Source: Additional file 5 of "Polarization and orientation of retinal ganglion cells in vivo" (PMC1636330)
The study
The authors film retinal ganglion cells (RGCs) differentiating in the retina of live zebrafish embryos, to ask how neurons polarize inside an intact neuroepithelium compared with in culture.

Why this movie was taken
To follow an apical marker protein within single differentiating RGCs. The embryo (no mutation or morpholino mentioned) was injected with Par3-GFP mRNA (green, ubiquitous; a fusion protein used as a marker of the apical side of the epithelium) and ath5:gap-rfp DNA (red, mosaic; membrane-targeted RFP driven by the ath5 promoter, expressed in RGCs and their precursors). Single panel; dashed lines and labels in the first frame mark the apical (top) and basal (bottom) sides. Blue arrowhead: tip of one cell's apical process; pink arrowhead: tip of the same cell's axon. Confocal stacks, usually shown as maximum projections. Starts at 32 hpf; the printed clock runs from 0 to 14 h 40 min, about 10 min per frame. Scale bar 10 µm.

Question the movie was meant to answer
Where is Par3-GFP in a red-labelled cell over time, and how does the cell's shape change?

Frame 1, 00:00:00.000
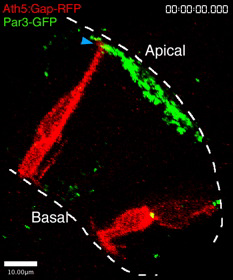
The retina at this stage is a neuroepithelium whose cells stretch from an apical surface, facing the pigment epithelium, to a basal surface, facing the lens and future vitreous. From other work, ath5-expressing precursors usually divide apically, and the newborn RGC moves its soma basally while staying attached at both surfaces; it later loses the apical attachment and sends an axon along the basal surface toward the optic nerve (PMC5767219). Par3, a scaffold that works with Par6 and aPKC, marks the apical junctional domain. The experiment asks whether an RGC keeps this inherited polarity as it changes shape, and where Par3 goes when the apical process detaches.

The tracked cell is still epithelial in form: it belongs to a labelled column about 45–50 µm long that tapers to the apical surface. The column has two brightness levels, a dimmer oval beside a brighter strip, so it may hold two overlapping cells. Its tip meets a Par3-GFP band, although unlabelled neighbours also express the fusion, so not all of that signal is its own. No axon is marked yet. The second labelled group seems further along, with a compact basal soma and a foot bent along the basal surface, possibly an early axon. A Par3-GFP spot sits at its soma's apical pole, perhaps in a retracting process tip; fainter membrane extends beyond it to the apical surface, possibly from another cell.

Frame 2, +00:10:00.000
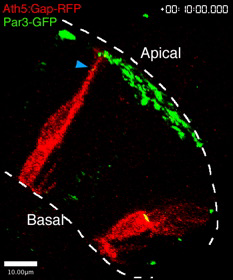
The tracked RGC has probably begun to let go of the apical surface. The authors now place its process tip about 5 µm below the Par3-GFP band, at a faint point where Par3-GFP overlaps the membrane RFP. If that point belongs to the cell, some Par3 is travelling with the withdrawing tip rather than staying behind in the junctional belt. The evidence is still thin: a similar faint speck lay lower in the process at the start, and RFP-labelled membrane still reaches the band. That membrane could be a neighbour's process lying alongside, as expected if the column holds two overlapping cells, or it could be a fine tether not yet released.

The soma and basal end keep their form, with no clear axon. In the second group, Par3-GFP remains at the soma's apical pole, now as a short streak, so this localization persists over ten minutes.

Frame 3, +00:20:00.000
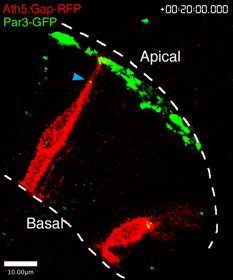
The tracked RGC is probably continuing to withdraw its apical process, with a small amount of Par3 still at the tip. The Par3-GFP point, now sharper, lies about 7 µm below the apical band, roughly 2 µm farther than ten minutes ago. Because this is measured against the band, tissue drift alone does not explain it. The brightly labelled process now narrows and dims abruptly at that point, which strengthens the case for a real process end.

A thinner strand still runs from there to the band and overlaps Par3-GFP. A neighbour's attached process seems the likelier reading, since the column below shows a dimmer oval soma beside a brighter strip, but a trailing tether is not excluded. The basal end remains in place without a clear axon, so withdrawal appears to precede visible axon outgrowth.

In the second group, Par3-GFP stays at the soma's apical pole while the membrane beyond it has faded, perhaps through retraction or a shift in focus.

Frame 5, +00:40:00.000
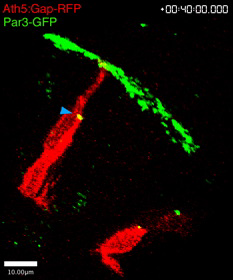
The tracked RGC is now withdrawing its apical process quickly, and Par3 is travelling with the tip. The Par3-GFP point lies about 17 µm below the apical band, up from 7 µm. It covered roughly 5 µm in each ten minutes, more than double the earlier pace, as if the cell has lost an apical restraint. The spot also grows brighter and more compact, probably because Par3 is gathering at the tip, although a change in focus could contribute.

The strand still reaching the band now kinks away from the retracting tip and runs into the dimmer soma alongside. This strongly favours a neighbour's attached process over a trailing tether. The tracked cell has no clear axon.

In the second group, the basal foot lengthens by only about 2–3 µm along the basal surface, too little to tell early axon growth from fluctuation. Par3-GFP remains at the opposite pole of that soma, though the spot is smaller.

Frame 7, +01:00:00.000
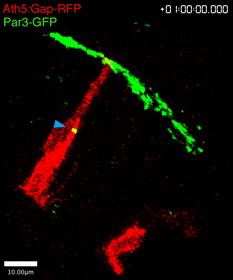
The tracked RGC keeps withdrawing its apical process, but the withdrawal is now slowing. The Par3-GFP point moves from about 17 to 23 µm below the apical band, covering most of that distance in the first ten minutes and only about 1 µm in the second. It stays compact and bright, so Par3 remains concentrated near the shortening end rather than visibly spreading along the membrane. The slowdown may mean that slack or tension in the process has been used up, or that retraction is intermittent. A short bright stretch of membrane lies just apical to the point; it could be a fine protrusion of the tip or overlap with the neighbour.

That neighbour's process still reaches the band, so detachment looks cell-specific. The tracked RGC's basal end shows no clear axon.

In the second group, the Par3-GFP spot at the soma's apical pole is no longer detected, through loss or a focus shift. Its basal foot varies without net growth.

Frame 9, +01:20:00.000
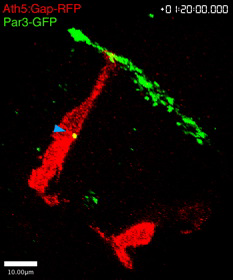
The tracked RGC is still shortening, but slowly. Its Par3-GFP spot moves from about 23 to 26 µm below the apical band, mostly in the first ten minutes. It remains a single compact point at the apical end of the soma, so the old apical pole keeps its identity well after leaving the junctional belt. The basal end has drawn in and rounded, and a thin, ragged membrane process now extends sideways from it. Fine basal strands change from frame to frame, so this is probably exploratory protrusion, not yet a clear axon.

The attached neighbour behaves oppositely: its soma bulge shifts about 5 µm toward the apical surface. It may be a precursor moving its nucleus apically before division, though no mitosis is visible.

In the second group, a new thin process, about 8 µm long, leaves the basal corner opposite the existing foot. This suggests that basal outgrowth is still being tested in more than one direction. Par3-GFP remains undetected there.

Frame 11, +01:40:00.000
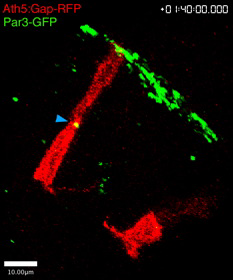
The tracked RGC has paused its apical withdrawal, while its still-attached neighbour carries its soma rapidly toward the apical surface. The RGC's Par3-GFP spot stays about 26 µm below the band throughout, and the cell tapers to that point, so Par3 still marks the former apical end without further shortening.

The neighbour's dim soma bulge, probably its nucleus, moves about 3–4 µm in the first ten minutes, then roughly 12–14 µm in the next ten, ending just under the band. In zebrafish retina, persistent apical nuclear movement is confined to roughly the half hour before mitosis and depends on myosin II rather than dynein (PMC2791877). This strengthens the precursor reading, though no rounding or division is visible yet.

The RGC's basal end first carries a short hook, then a faint thread about 14 µm long running sideways. This could be a long exploratory filopodium or an early axon; persistence will decide. In the second group, the newer thin process persists and thickens while the opposite foot shortens.

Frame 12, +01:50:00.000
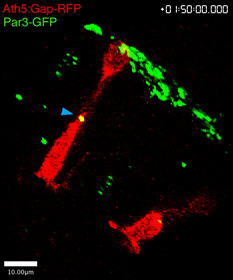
The attached neighbour has brought its soma up against the apical surface and is probably starting to round for mitosis. Its broad column has gathered within ten minutes into a compact body about 8–10 µm across, just under the Par3-GFP band, with only a thin process trailing basally. This strengthens the case for interphase nuclear migration in a precursor, but no division is visible, and the membrane marker cannot show chromosomes. Its contact with Par3-GFP remains apical.

The neighbour's narrowing exposes the tracked RGC's end more clearly: the Par3-GFP spot sits near its tapered tip, about 25 µm below the band, so the pause continues. A short membrane stub projects beyond the spot. The RGC's sideways basal thread has not persisted in place; a faint strand now angles apically, favouring exploratory filopodia over an axon.

In the second group, a small Par3-GFP spot is again visible at the soma's apical pole, so its earlier disappearance was probably not a permanent loss.

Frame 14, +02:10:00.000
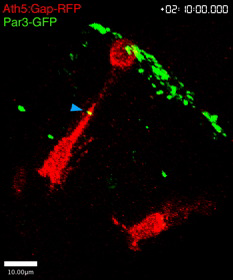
The attached neighbour has completed rounding at the apical surface, as a retinal precursor does on entering mitosis. Its tapered body becomes a near-sphere about 8 µm across, with membrane RFP outlining a dimmer interior, while its basal process thins to a faint thread. Mitotic cortical tension is the probable cause. Its Par3-GFP overlap stays on the apical side, and no cleavage furrow is visible yet.

The tracked RGC has not resumed withdrawal. Its Par3-GFP spot lies about 23 µm below the band, within a couple of micrometres of before, but the cell is reshaping: its bulk gathers basally and a slender apical process re-forms above it. Membrane now extends nearly 3 µm beyond the spot, which has shrunk, so Par3 marks the near-tip region rather than the extreme end; the tip may be protruding again. Strands beside the soma could be filopodia or the neighbour's basal process, and no axon is clear.

On the RGC's far side, a dim ath5-labelled cell body becomes visible at basal level, through new reporter expression or movement into the imaged volume. In the second group, both basal processes thin and the Par3-GFP spot fades again, consistent with exploratory growth and intermittent detection.

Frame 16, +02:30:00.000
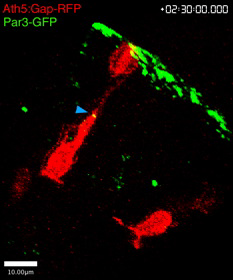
The attached neighbour is very probably dividing at the apical surface. At 02:20 its mitotic sphere stretches along the surface from about 8 to 11 µm and becomes two-lobed, with bright membrane between the lobes. By 02:30 it is more upright, and a bright membrane sheet runs from its apical contact through its middle, with a dimmer compartment on each side. New membrane between two daughters, with a cleavage plane roughly perpendicular to the surface, explains this best, although chromosomes are unlabelled and the two cells have not moved apart. Its Par3-GFP overlap stays apical, and its thin basal process persists through rounding.

The tracked RGC holds its apical end about 23–24 µm below the band. The membrane beyond its Par3-GFP spot has shortened to about 1–2 µm, so the suspected tip protrusion was not sustained. Fine strands now appear along the opposite side of the soma, consistent with continued exploration, without a clear axon.

The second group's soma becomes rounder, and the membrane joining it apically fades. Its two basal processes persist, neither clearly dominant.

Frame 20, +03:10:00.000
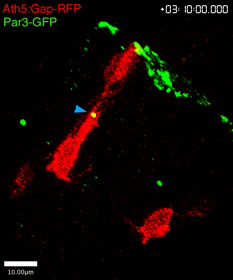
The attached neighbour is leaving its rounded state and re-elongating, as retinal precursors do after mitosis. Its sphere becomes a spindle-shaped body with a narrow Par3-GFP-rich apical contact, its bulk moves about 3 µm basally, and its thin basal process thickens within ten minutes. From 03:00 the basal part looks split into two strands, with a small gap between them at 03:10. Two overlapping daughters, each with a basal process, would explain this, but I cannot resolve two cell bodies, so division remains inferred.

The tracked RGC still holds its Par3-GFP about 24 µm below the band. The signal becomes brighter, sometimes forming a short bar across the process, and now caps the brightly labelled end, so the old apical domain persists without junctional attachment. A roughly 8 µm filopodium leaves the process just below this cap and is gone ten minutes later, while basal strands also come and go. Exploration is therefore not confined to the basal end, and no lasting axon has emerged.

The second group's basal processes shorten and fade.

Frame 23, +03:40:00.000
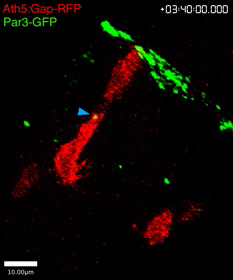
The tracked RGC holds its shortened apical process and remodels its basal half, the end from which an axon would be expected. Its Par3-GFP spot stays about 24–25 µm below the band, so withdrawal has not resumed. The spot dims, with 1–2 µm of membrane intermittently beyond it, suggesting that Par3's position is more stable than its detectable amount, although focus could contribute. The soma rounds out beneath a distinct process. A faint strand along its side at 03:20 and 03:30 gives way to short, ragged protrusions by 03:40, still without a persistent axon.

The neighbour continues re-elongating, and its bulk extends basally while its Par3-rich contact stays apical. The gap between its two basal strands does not persist, and the dim oval at 03:30 could simply be a nucleus, so the two probable daughters still cannot be told apart.

In the second group, basal processes withdraw or fade further. A Par3-GFP speck appears on faint membrane apical to the soma, but its ownership is unclear.

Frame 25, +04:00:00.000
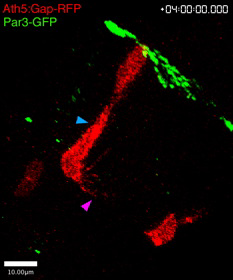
The tracked RGC has probably begun axon outgrowth at its basal end, opposite its inherited apical pole. The ragged basal protrusions become a fan of fine processes within twenty minutes, and the authors mark the axon tip first against the soma, then about 7 µm along the lowest strand. Such a fan resembles a forming growth cone probing the basal environment, probably with actin-rich filopodia. In other work, basal laminin contact orients this step, and RGCs in the intact retina skip the long multipolar phase seen in culture (PMC3087191). Another roughly 9 µm strand angles back apically, so a single dominant axon is not yet established.

The apical process has not withdrawn further. It stays evenly bright to about 24 µm below the band at 03:50 and about 21 µm at 04:00, several micrometres beyond the marked tip, so its end may have re-extended a little, though overlap with the neighbour's basal strand could exaggerate this. Par3-GFP is not detected at that end in either frame. The timing does not show that losing Par3 triggers the axon, since the spot has dimmed before and focus could contribute. The neighbour keeps its Par3-rich apical contact.

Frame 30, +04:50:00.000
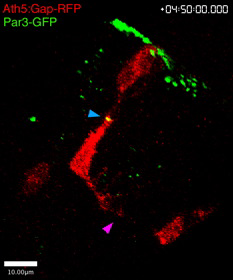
The tracked RGC is now committing to one axon at its basal end while its former apical end keeps its identity. By 04:30 the fan of fine processes has resolved into a dominant strand, and the other branches dwindle. This strand lengthens from about 7 to 16 µm, with its largest advance between 04:20 and 04:40, when a distal branch probably became the leading tip. The far end splays into a broad, ragged shape, as expected of a growth cone, and the soma narrows toward the axon base.

Par3-GFP reappears near the apical process tip at 04:10, about 23 µm below the band, drops out, then returns brightly at 04:40 and 04:50, about 27 and 25 µm below it, so these absences do not mean permanent loss. A dim Par3-GFP speck overlaps the young axon shaft at 04:20 only; similar specks lie in the tissue around it, so it is probably not the axon's own, and none marks the axon tip.

The neighbour remains apically attached. In the second group, a brighter membrane strand leads apically from the soma from about 04:20, perhaps its own apical process coming back into view.

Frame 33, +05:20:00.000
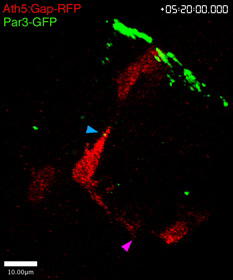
The tracked RGC is extending its axon while its apical withdrawal resumes after the long pause, so both ends are now remodelling. The axon lengthens from about 16 to 21 µm, mainly in the first and last ten minutes. Its shaft first consolidates into a smooth curve, then the faint tip splays again, as a growth cone would while alternately advancing and probing. With the side branches gone, this basal strand is now a persistent axon.

The Par3-GFP spot moves steadily from about 25 to 30 µm below the band, roughly 1.5–2 µm in each ten minutes. The membrane end withdraws less, to about 27–28 µm, so the spot now lags about 2 µm behind it; the soma shifts basally a little as well. Par3-GFP dims and shrinks yet stays near that tip. A speck overlaps the axon shaft at 05:10 only and none is evident at the axon tip, so the two ends remain molecularly distinct during outgrowth.

The neighbour keeps its Par3-rich apical contact. Its basal strand fades, and by 05:20 its column narrows to a waist, as if two bodies were beginning to separate along the apical-basal axis.

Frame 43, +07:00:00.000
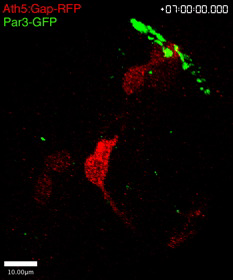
The tracked RGC is completing its change from epithelial to neuronal shape: its apical process folds into a compact cell body, with the axon opposite. The apical tip moves about 3–4 µm farther from the band while the soma stays about 40–42 µm below it, so the process itself shortens, mostly after 06:10. The axon shaft is smoother and persists, but its visible length falls from about 21 to 16 µm. Its end fades out, so it has probably grown out of the imaged volume, though retraction is possible.

Par3-GFP is at most faint at the tip between 05:40 and 06:10, returns brightly at 06:40, then is undetected there at 07:00, so it is only intermittently detectable. It is not evident on the axon.

The neighbour's column resolves into two bodies of similar brightness, as two daughters would: a rounded basal one, shifted about 4 µm basally and carrying a thin basal process until 06:10, and an apical one at the Par3-rich contact. By 06:40 a third, much dimmer body lies beside them, probably an overlapping unrelated cell. The dim cell on the RGC's far side also resolves into two bodies, and the second group fades to a thin strand.

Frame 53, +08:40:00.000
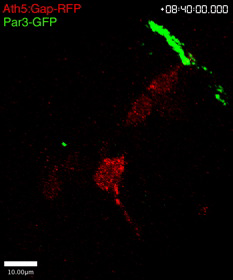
The tracked RGC has folded in most of its apical process, leaving a compact soma with one basal axon. From apical tip to axon base it shortens from about 16 to 11 µm, mostly in the first twenty minutes. A small bump reappears at 07:30 but later flattens into an apical corner. The soma stays about 40 µm below the band, so the process is being absorbed rather than the cell body moving. Par3-GFP sits at that apical corner throughout 07:40–08:20, brightest at 08:20, then is undetected by 08:40. Stray specks are much rarer at other places in the tissue, so this signal probably belongs to the cell's former apical pole. None is evident on the axon, which fluctuates around 14–18 µm on the same course. It now looks beaded, possibly through uneven membrane supply or weak signal.

The neighbour's two bodies merge into one column at 07:50, then part again with a clear gap by 08:20, which supports two daughters. The basal body moves about 7 µm farther from the band. The other lingers apically, then follows by 08:40, tapering toward the Par3-rich contact. The third, dimmer body stays beside them, so overlap with unrelated cells remains a caution.

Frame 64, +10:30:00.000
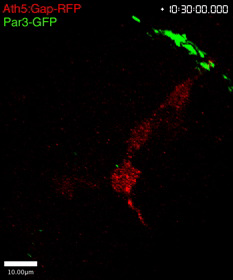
The basal member of the likely daughter pair is now translocating toward the RGC layer, while its sister stays behind. From the Par3-rich apical contact, the basal body moves from about 20 to 29 µm, mostly by 10:10, while the apical body settles at about 12 µm. Thin membrane still links the two bodies, so the basal cell may keep an apical process running past its sister; the third, dimmer body lies beside this link. In other work, newborn RGCs descend while attached at both surfaces, and the cell that inherits the basal process moves faster than its sister (PMC5767219). The basal body carried the basal process here, but its fate is not yet visible.

The tracked RGC keeps its soma about 41 µm below the band, with one axon on its established course. The axon's visible length falls from about 16 to 11–12 µm; it may be leaving the imaged volume, or retracting. Par3-GFP spots appear on the soma's apical face, most clearly at 09:30, 09:40 and 10:30, but toward one side, roughly 50° round from the earlier corner. Either the marked site has shifted or these are different granules. None is evident on the axon. By 10:30 a small apical bump meets the descending cell's basal strand, so it need not be a regrown process.

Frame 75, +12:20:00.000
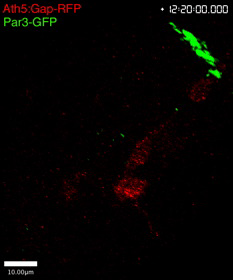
The two likely daughters are now moving apart, and the basal one appears to be detaching apically with Par3 at its process tip. From about 11:40 a Par3-GFP speck leaves the region of the apical sister's base along the line of the basal cell's process, at about 11–12 µm from the Par3-rich contact, and reaches 14 µm at 12:10 and 16 µm at 12:20, lying at or just beyond the faint process end. Such orderly movement favours a withdrawing tip over a stray granule. The membrane link between the sisters is undetectable by 12:20. The basal body descends from about 29 to 33 µm, mostly after 11:40, and nearly abuts the tracked RGC.

Its sister rounds up and moves the other way, from about 11–12 to 7 µm. In lineage tracing, the sister of a newborn RGC is usually a progenitor that divides again (PMC3485567). An apical return would fit, but neither fate is shown here.

The tracked RGC keeps its soma about 42–43 µm from the contact and its axon on course, with about 12 µm visible. Par3-GFP touches its apical edge at 11:00; specks at 11:20, 11:40 and 11:50 lie 2–3 µm away, where the descending cell adjoins, so their ownership is unclear. None marks the axon tip.

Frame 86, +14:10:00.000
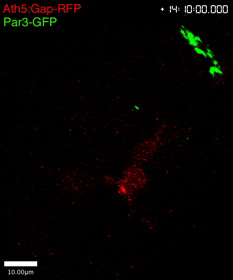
The basal member of the likely daughter pair continues to withdraw a detached apical process with Par3 at its tip, repeating the tracked RGC's sequence. The Par3-GFP speck lies 16 µm from the Par3-rich contact at 12:30, goes undetected at 12:40, then lies at the faint process end at 13:00, 13:10 and 13:20, about 19 to 21 µm away. It advances about 5 µm in the hour, more slowly than the tracked RGC's fastest withdrawal. It is undetected afterward, while visible membrane ends about 22–23 µm away by 14:10, though RFP is weak. A second speck moves slowly alongside, from about 25 to 27 µm between 12:50 and 13:30, perhaps in the dimmer third cell. The daughter's soma stays at about 31–33 µm, so descent has paused, and it now abuts the tracked RGC; no axon is visible.

Its sister shifts to about 5 µm by 13:00, then fades almost entirely, through lost RFP or leaving the volume.

The tracked RGC keeps its position and a faint 12 µm axon without evident Par3. Membrane RFP concentrates near the axon base, and a 4–5 µm side protrusion is clear at 14:10, too new to interpret.

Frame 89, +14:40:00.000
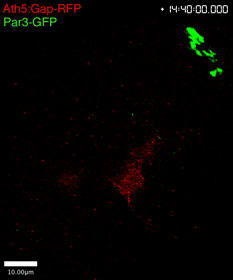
The basal member of the likely daughter pair is probably still absorbing its apical process. Its visible membrane end recedes from about 23 to 26–27 µm below the Par3-rich contact. Its cell body may also shift a micrometre or two basally, since the dim gap between it and the tracked RGC fills in, so process shortening and descent cannot be fully separated. A faint Par3-GFP streak lies at that end at 14:40, consistent with Par3 following the tip, but similar specks elsewhere make its ownership weak. No axon is visible from this cell.

The tracked RGC holds its soma about 41–43 µm from the contact and keeps its single axon, traceable for roughly 12 µm at 14:30 and mostly faint beyond its base at 14:40. The bright membrane near the axon base disperses by 14:20, and the side protrusion shrinks to a corner, so it was probably a transient filopodium.

Over the movie, this RGC kept Par3 intermittently at or near its former apical pole, never in a sustained way in its axon, which grew from the opposite end. That supports inherited polarity but does not show that Par3 directs it.

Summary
Retinal neuroepithelial cells span the tissue, with Par3 at their apical junctions. A newborn RGC must release its apical attachment and grow an axon basally. The tracked RGC starts within a 45–50 µm labelled column shared with an overlapping neighbour. From about 00:10 its apical process appears to detach and withdraw, fastest between 00:20 and 00:50, carrying a Par3-GFP spot. The spot then stays about 23–27 µm below the apical band until 04:50, while transient filopodia probe, mostly basally. From about 03:40 basal protrusions fan out, and by 04:50 one dominates as the axon, about 21 µm long at 05:20. Withdrawal resumes from about 05:00, and by 08:40 the process is mostly absorbed, leaving a compact soma with one basal axon that persists, faintly, to the end. Meanwhile the attached ath5-labelled neighbour moves its soma apically (01:00–01:50), rounds up (02:00–02:10) and very probably divides (02:20–02:30). Its likely daughters separate by 08:20; one descends beside the RGC and, from about 11:40, withdraws a Par3-tipped process of its own.

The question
Largely answered for this cell. The shape change is clear: apical process withdrawal begins hours before axon outgrowth, and the axon emerges from the opposite, basal end (00:00, 01:20, 03:10, 04:50, 07:00). Par3-GFP is clearest as a compact spot at or near the withdrawing tip from 00:20 to 03:40, and again at 04:10 and from 04:40 to 05:20. Later it is intermittent, bright at 06:40 and at the soma's apical corner from 07:40 to 08:20, then scattered and less securely the cell's own. Between 07:00 and 12:20 it touches or closely borders the apical side in about a third of frames, against about 5% for equivalent places elsewhere. On the axon, only single-frame specks overlap the shaft (04:20, 05:10), like strays nearby. At the first frame, the band includes unlabelled neighbours' Par3. Late absences are ambiguous because signals are weak and the spot may leave focus. The movie supports retained apical-basal polarity, but does not show that Par3 directs axon position; other work gives basal laminin contact that role (PMC3087191).

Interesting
1. Withdrawal is fast, then pauses for over three hours, resuming around axon extension. This could mean an initial release of tension, then a separate absorption step. The kinetics are fairly sure, the cause speculative. Test: laser-cut the apical attachment, or inhibit myosin locally, while imaging junctions and actomyosin.

2. The neighbour very probably divides, and its daughters take different depths. The basal one seems to repeat the RGC's sequence, its Par3 speck withdrawing from about 11 to 21 µm between 11:40 and 13:20, while its sister returns apically. This could be an RGC-plus-progenitor division, the usual pattern in lineage tracing (PMC3485567). Kinship and fate are uncertain, and a third dim cell overlaps the pair. Test: photoconvert the precursor, image with a histone marker, and stain daughters for RGC markers.

3. Par3-GFP repeatedly vanishes and returns near the same former apical end. Par3 could disperse and recluster at a stable landmark, but focus drift is equally possible. Its apical bias is real until about 08:20; the mechanism is uncertain. Test: fast, deep volumetric imaging of mosaic, endogenously tagged Par3 with aPKC or centrosome markers, plus photobleaching recovery.

